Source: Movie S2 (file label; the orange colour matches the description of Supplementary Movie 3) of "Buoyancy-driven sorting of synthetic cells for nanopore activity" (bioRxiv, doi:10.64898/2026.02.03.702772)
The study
The authors work with giant unilamellar vesicles (GUVs, cell-sized lipid vesicles, no living cells) filled with raffinose and placed in a glucose medium. They compare vesicles with and without membrane pores.

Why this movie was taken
Two populations, with and without the pore protein alpha-hemolysin, were mixed 1:1 in a 400 µm high channel, stored upside-down, then imaged with a light-field microscope. This is a single-channel 3D reconstruction. Orange is the membrane dye Atto550-DOPE (561 nm excitation), which by the text labels vesicles without alpha-hemolysin; the other population (Atto488, cyan) is not displayed. The imaged box is 1400 x 1400 x 400 µm, seen in perspective; blue lines are part of the display. The frame interval is not given; a late frame is printed 15 min.

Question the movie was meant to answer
How are the vesicles of this population distributed over the channel height, and does this change with time?

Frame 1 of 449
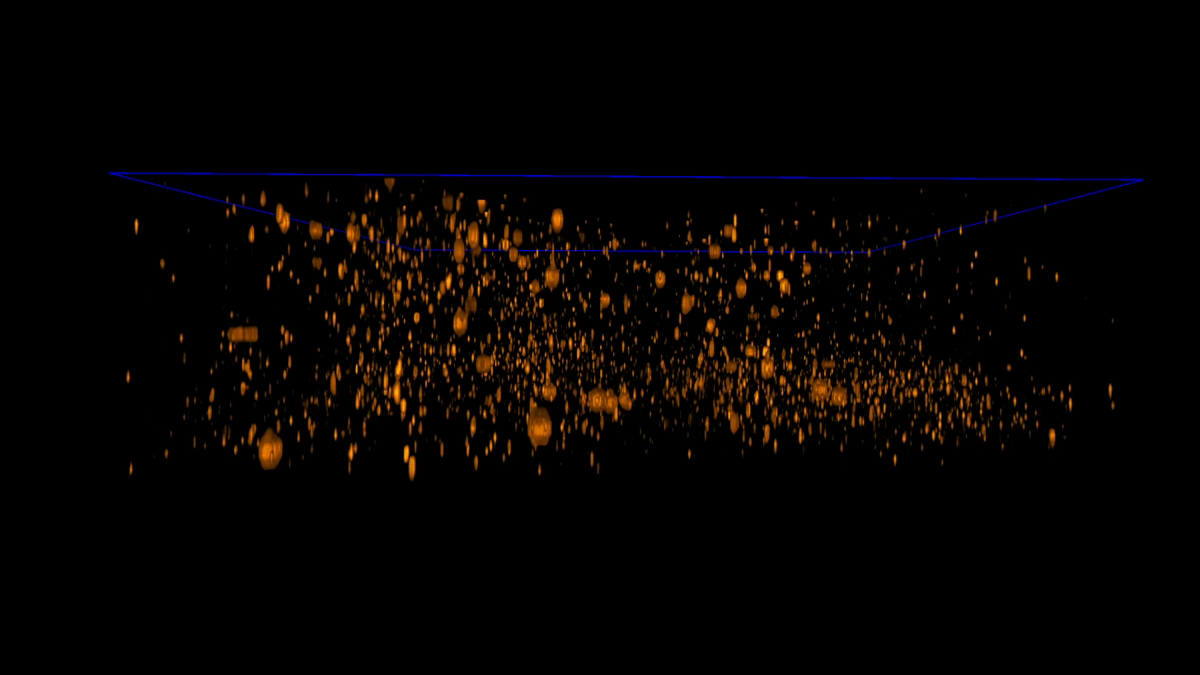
These giant vesicles are minimal cell mimics: a lipid bilayer, marked here by Atto550-DOPE, encloses raffinose while glucose surrounds it. An intact bilayer lets water through but holds back these sugars on the timescale of minutes. At similar osmolarity a raffinose solution is denser than a glucose one, so a sealed vesicle should be heavier than its medium and sink, larger ones faster because Stokes settling speed rises with radius squared. Alpha-hemolysin forms pores wide enough for both sugars, which should let the lumen exchange with the medium and erase that density difference. The upside-down storage probably collected dense vesicles on what became the channel's upper side, so that turning it over starts their descent. The movie tests whether this population, by the text the pore-free one, falls and accumulates at the bottom.

At this moment the population is already split. On one side, vesicles of all sizes are suspended from just below the upper face to the lower region. Away from that crowd, about two thirds of the label sits low, in a dense band of small vesicles that follows the floor as perspective draws it; in the companion channel of the same recording, less than half of the pore-bearing label lies that low. Some settling has therefore probably happened already, but one frame cannot show direction, and perspective mixes depth with height. The vertical stretching of the vesicles is probably reconstruction blur, not membrane deformation.

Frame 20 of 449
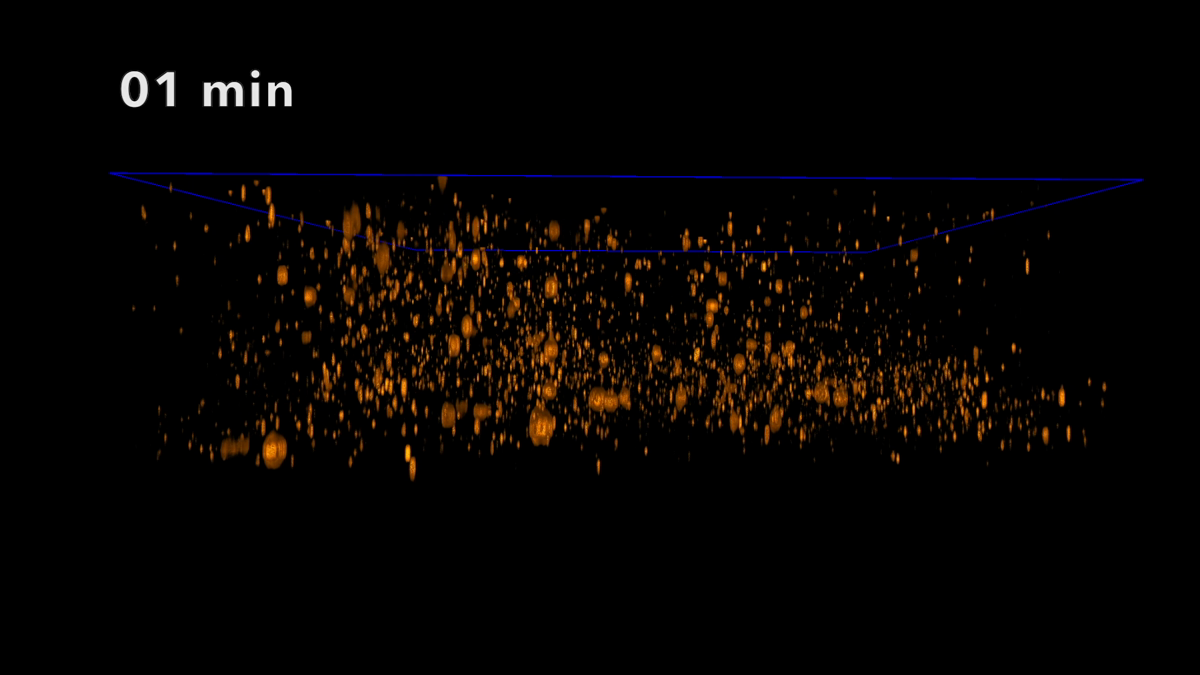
The vesicles are sinking, and the larger ones show it most clearly: several in mid-channel fall a good fraction of its height, and a cluster near one side descends as a unit, slowing as it arrives beside a large vesicle in the lowest layer. This is what sealed, raffinose-filled vesicles should do in glucose: the membrane keeps the denser lumen from exchanging, so gravity outweighs buoyancy until the floor stops them.

The largest low vesicles barely move, and neither does the band of small ones along the floor away from the crowd, so both had probably settled before the movie began. Meanwhile, faint large vesicles appear just below the upper face and move down, probably late departures from the material collected there during upside-down storage. On the crowded side many small vesicles remain suspended and on average hardly sink, consistent with radius-squared settling. Bulk flow does not explain the fall of the large ones: pore-bearing vesicles imaged in the same volume drift slightly upward meanwhile. The clock reads 01 min, too coarse for a reliable speed.

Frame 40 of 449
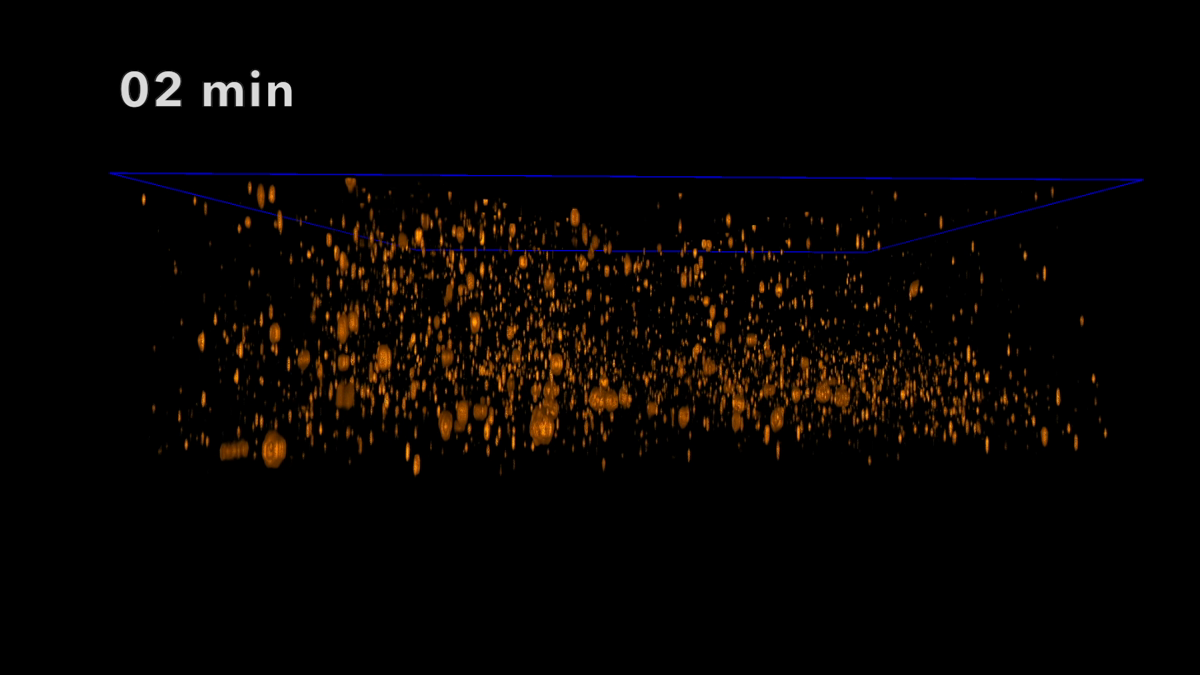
The vesicles keep settling, and their speeds sort them by size. Several large ones that began just below the upper face, including an adjacent pair, descend steadily through roughly the middle third to half of the channel, while somewhat smaller neighbours at comparable heights cover little more than half that distance. This fits Stokes settling with a persisting density excess: if these lumens were losing raffinose quickly, their fall should slow noticeably, and it does not. The pair stays together, probably because the vesicles adhere or share each other's flow, though chance proximity is possible.

Two other large vesicles reach the lowest layer beside earlier arrivals, which remain almost still, so the floor layer is growing. One fairly large vesicle near the upper face barely sinks; it may be held at the surface or have less density contrast. Many small vesicles still fill the height, so sorting remains incomplete.

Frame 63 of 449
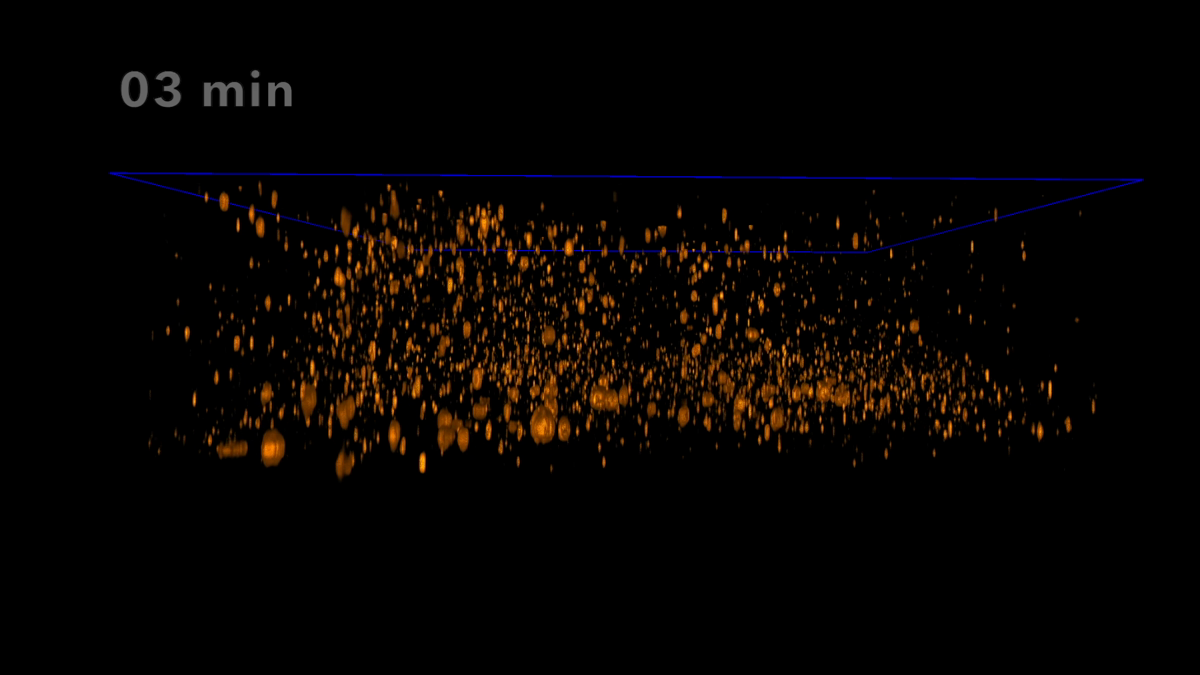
The larger vesicles keep sinking to the lower region, so their raffinose-loaded lumens still outweigh the surrounding glucose, but their pace drops. The adjacent pair stays together as it falls from mid-channel, and a comparably large neighbour descends almost equally far; both move about a quarter more slowly than in the previous minute. Slowing of several vesicles at similar heights fits growing drag as the floor approaches or a weak opposing flow. Loss of sugar would also slow them, so the fall shows that a density excess remains but cannot exclude some leakage. Another vesicle comes down beside the largest one on the floor, which stays put, so the bottom layer gains another member.

One large, faint vesicle turns up at mid-height and then sinks with the pair. It probably drifted in through the side of the imaged box, so vesicle numbers here need not be conserved. Another large vesicle emerges just beneath the upper face and moves down more slowly, perhaps because the nearby wall adds drag. Small vesicles still occupy every height on the crowded side: its slow fraction has hardly cleared.

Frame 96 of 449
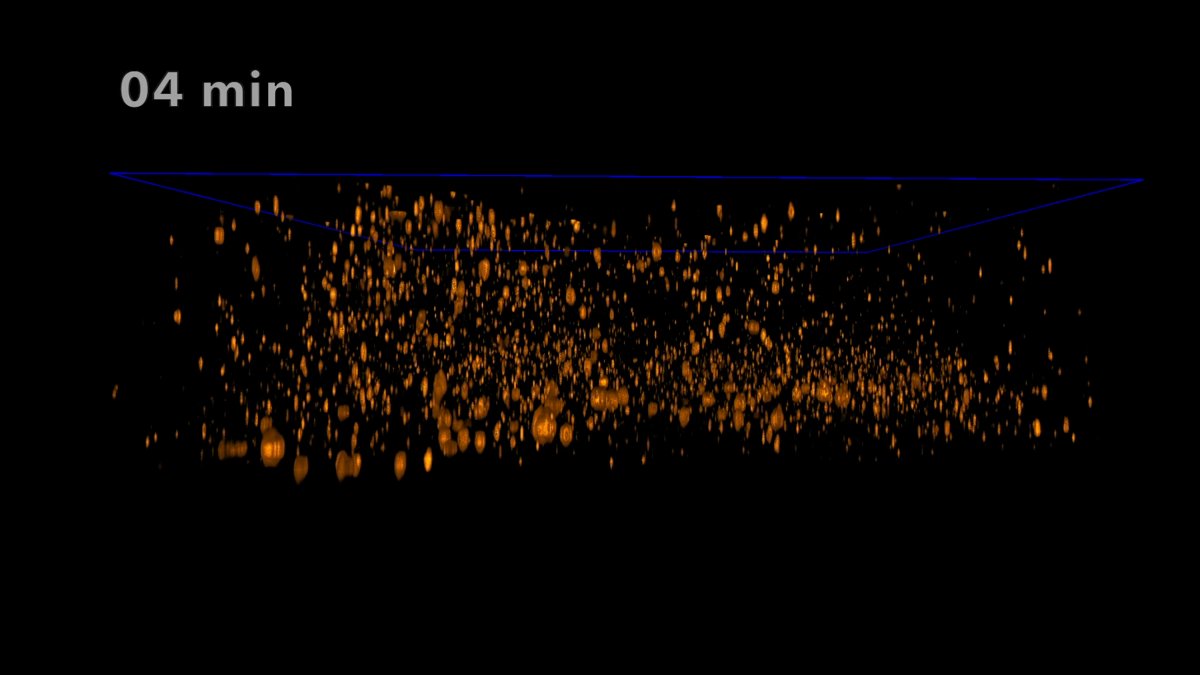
The floor is now stopping the leading large vesicles, and the bottom layer grows by several members. One sinks beside the largest near-side vesicle, slowing progressively before it stops. Another comes down into an adjacent resting pair, and a neighbour halts about halfway through the interval. The gradual braking fits fluid being squeezed from under each vesicle, whose drag rises near a wall. The arrivals then remain distinct, with no visible bursting or fusion, so their membranes probably only touch or weakly adhere.

Behind them, a large vesicle drops from mid-channel almost to the floor cluster without obvious slowing, so its lumen still carries a density excess. Others below the upper face descend more slowly, while further vesicles emerge there with flat tops, probably clipped by the edge of the imaged box. Supply from above therefore continues, which helps explain why small vesicles still occupy every height while the large ones pile up below.

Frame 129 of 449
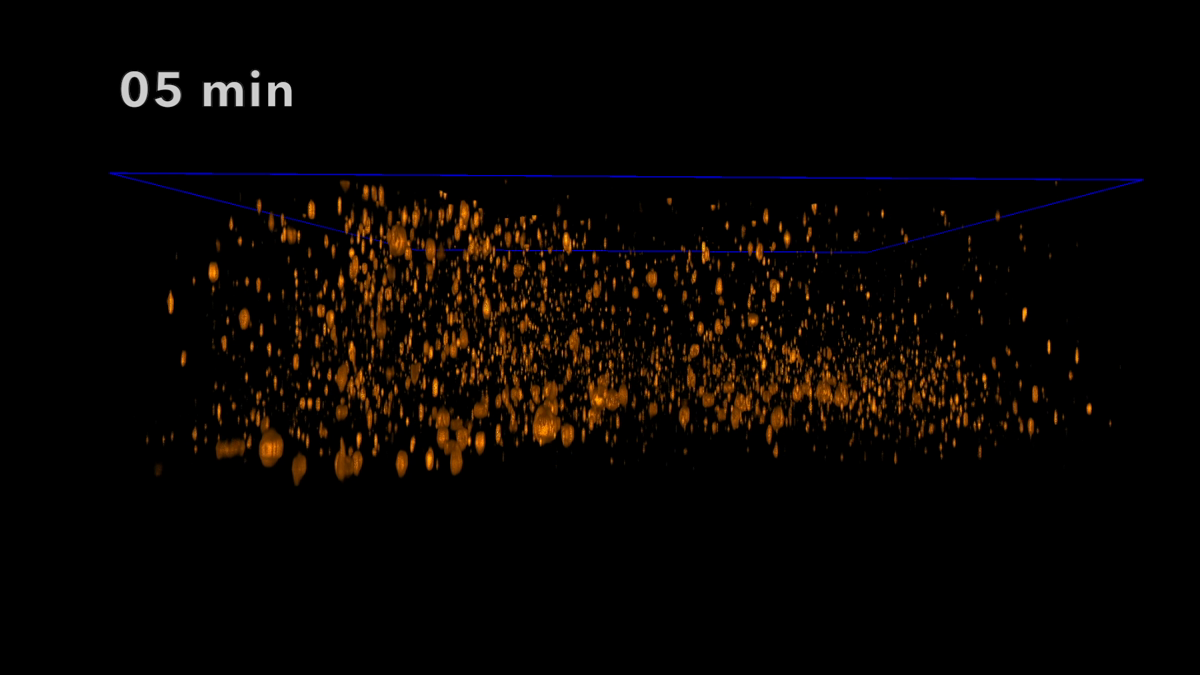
The pore-free vesicles keep settling, and the large one that led the last wave has now reached the bottom. It passes in front of the cluster it seemed about to join and ends beside resting vesicles in the lowest layer, which otherwise hold their places. Its fall shows no marked slowing until the end, so its membrane has still not let the density excess run down.

Above, one of the largest late arrivals emerges fully. Its flat top becomes a rounded outline as it moves down, supporting the idea that the box edge had clipped it. It then sinks more slowly than several smaller vesicles already in mid-channel, so size alone does not set the pace. Drag near the upper wall, weak adhesion or a smaller density contrast could each hold it back; a later speed-up would favour the wall.

Small vesicles still span the height, and the crowded side keeps receiving vesicles from above, so the upper channel has not cleared by 5 min.

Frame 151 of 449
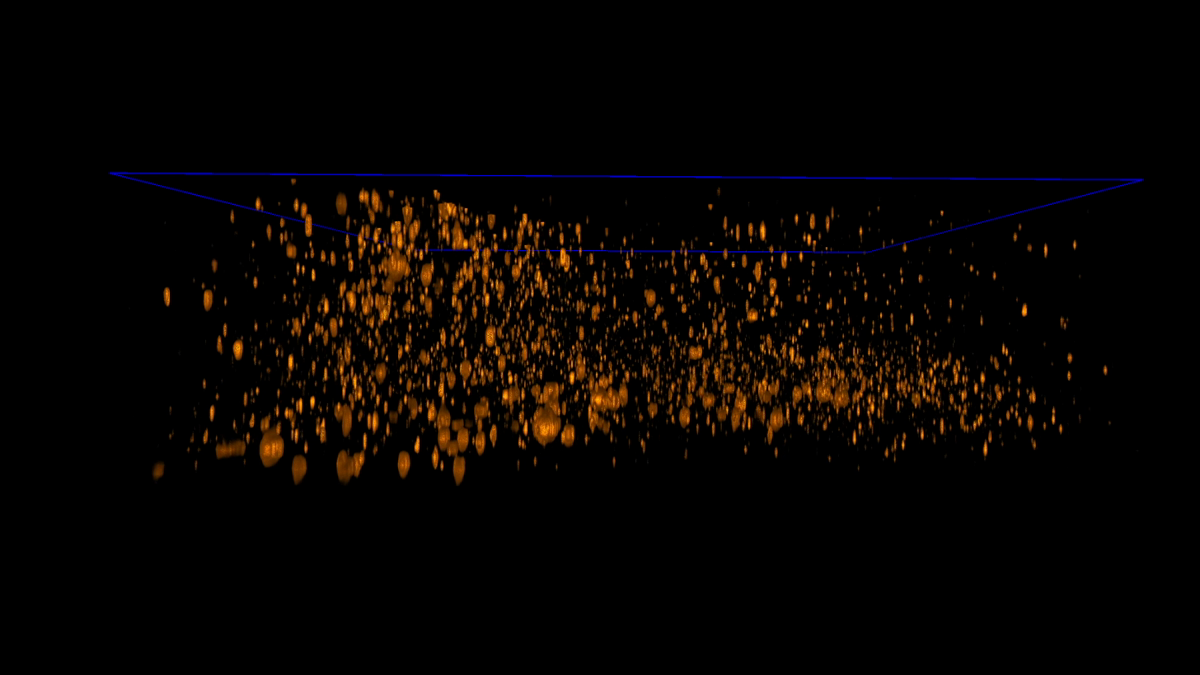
The vesicles go on settling steadily, so a driving density excess persists. The large late arrival leaves the upper face and descends continuously, with at most a slight speed-up, and keeps pace with a smaller neighbour beside it. Its pace is only about a quarter of that at which comparably large vesicles crossed mid-channel in the first two minutes, more than perspective alone should account for. Wall drag cannot explain this once it is clear of the upper face; a smaller density contrast, or a body made of several smaller vesicles, fits better. Other smaller vesicles lower down cover almost twice the apparent distance, so size does not rank the speeds here.

One mid-channel leader falls almost to the floor layer, whose large members stay put and distinct. Near the side edge, a smaller vesicle stays at nearly constant height while two neighbours sink, perhaps because it has less density contrast or local flow carries it. More flat-topped vesicles enter beneath the upper face on the crowded side, so supply from above continues and this population remains spread over the height.

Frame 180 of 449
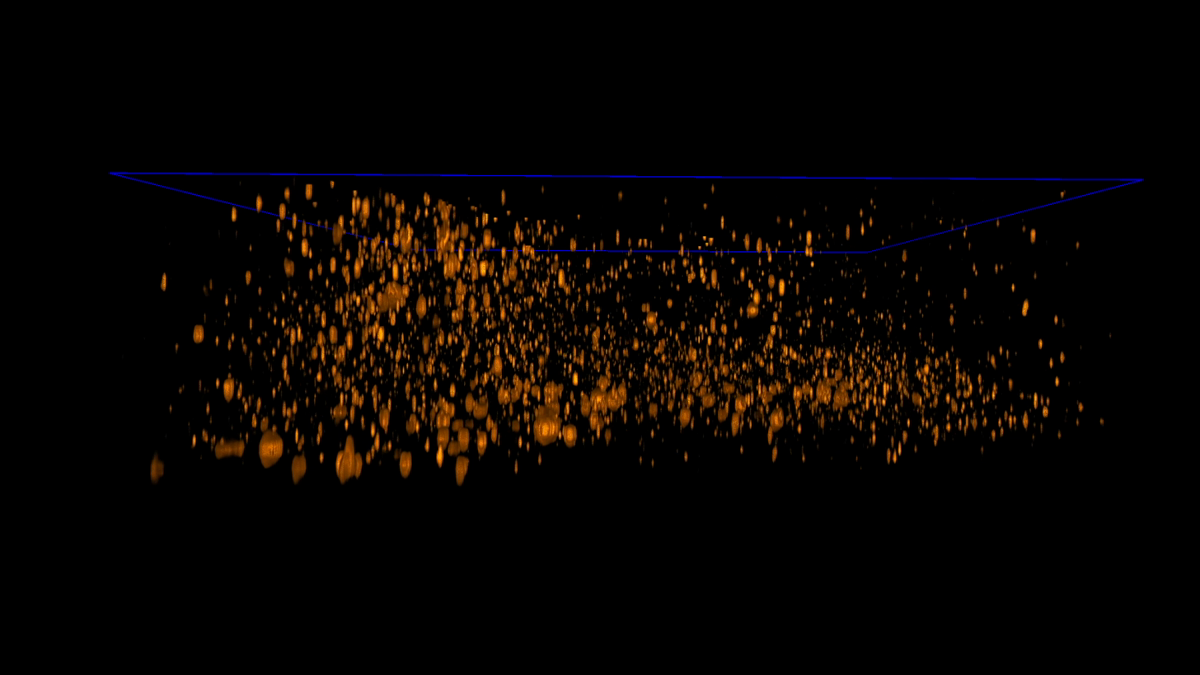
The population is still sedimenting at about 6 min, with no visible loss of its density excess. The large late arrival and its smaller neighbour descend together at a nearly constant pace, and vesicles lower down now move only modestly faster, so the near-twofold contrast I described earlier does not persist. The late arrival also looks lobed and changes outline; it may be several overlapping or loosely associated vesicles rather than one giant sphere, which would make its apparent size a poor guide to settling speed.

A large vesicle sinks onto a resting pair in the floor layer and stops there without visible bursting or fusion. Near the side edge, two vesicles keep falling while the one that had held its height drifts slightly upward. A smaller density contrast alone could explain hovering, but rising requires a lighter vesicle or an upward flow, possibly fluid displaced by the descending crowd. More vesicles still come down from the upper face, keeping the height populated.

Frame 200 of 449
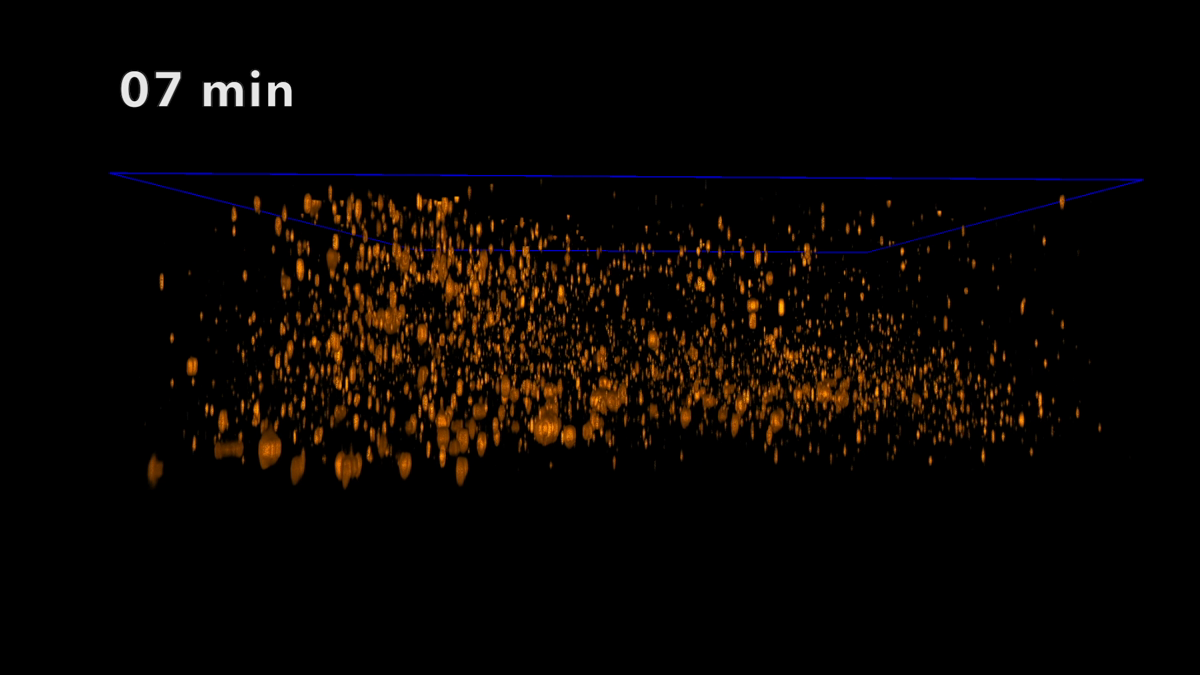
The vesicles keep sedimenting at about 7 min, so their membranes still appear to retain enough raffinose to outweigh the medium. The lobed late arrival sinks without stopping, but its smaller neighbour now covers slightly more distance, so the two no longer strictly keep pace. The lobed body also ends broader and more diffuse, which further favours a loose or overlapping group over one giant vesicle, whose size alone would predict a clear lead.

Near the side edge, two vesicles fall steadily while the third merely holds its height. Its earlier rise has not continued, which points to a weak or fluctuating local flow acting on a vesicle with little excess weight, rather than steady buoyancy. Attachment is less likely, since it drifted before.

The large floor vesicles stay in place and distinct, and no large mid-channel vesicle clearly joins them. On the crowded side, vesicles still enter just beneath the upper face as others move down, so the population remains spread through the height.

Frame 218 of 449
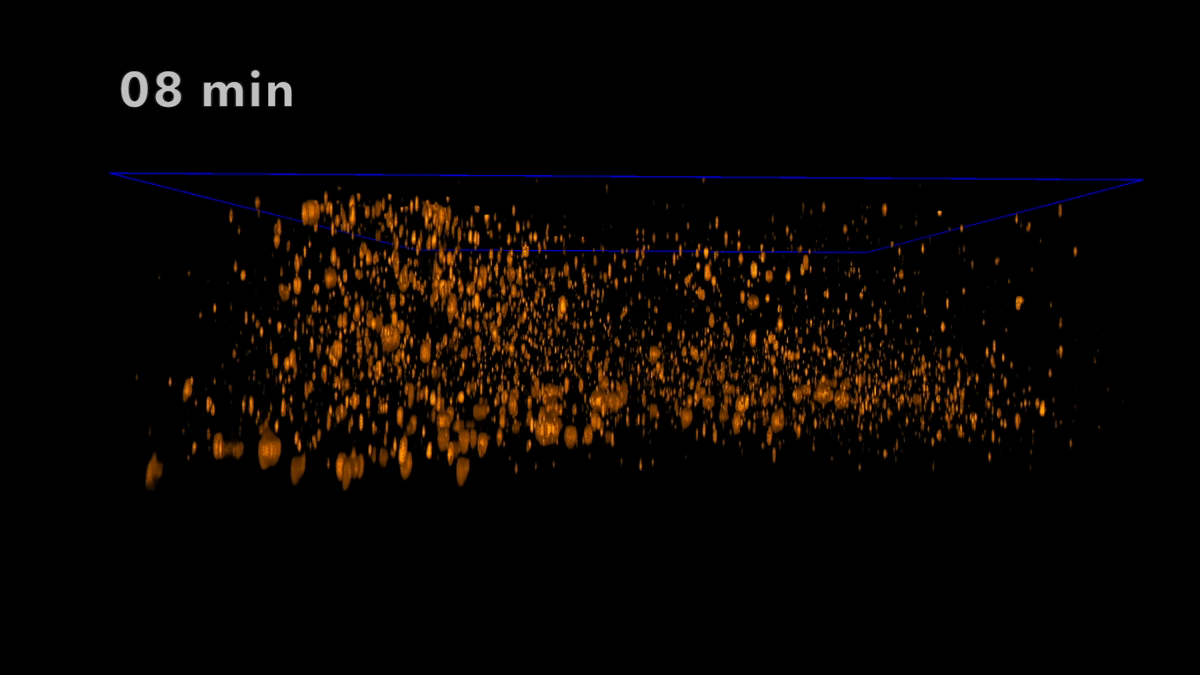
The pore-free vesicles go on sinking at about 8 min, so their lumens still outweigh the medium. The lobed late arrival now resolves: its broad outline narrows to one compact, rounded vesicle, with smaller vesicles trailing just above it. That favours overlap or loose association over a single deforming body, whose bilayer would have no obvious reason to change shape. It descends about as far as its smaller neighbour, so even the vesicle now in view gains no clear lead. Crowding or a smaller density contrast could still explain this.

Near the side edge, the hovering vesicle edges slightly upward and fades until barely detectable. It has probably drifted out of the imaged volume, since a weak flow could carry a nearly neutral vesicle; rupture is less supported. A neighbour there keeps sinking.

The large floor vesicles remain in place and distinct, while a large flat-topped vesicle emerges below the upper face on the crowded side. Supply from above therefore persists, and the channel height stays populated.

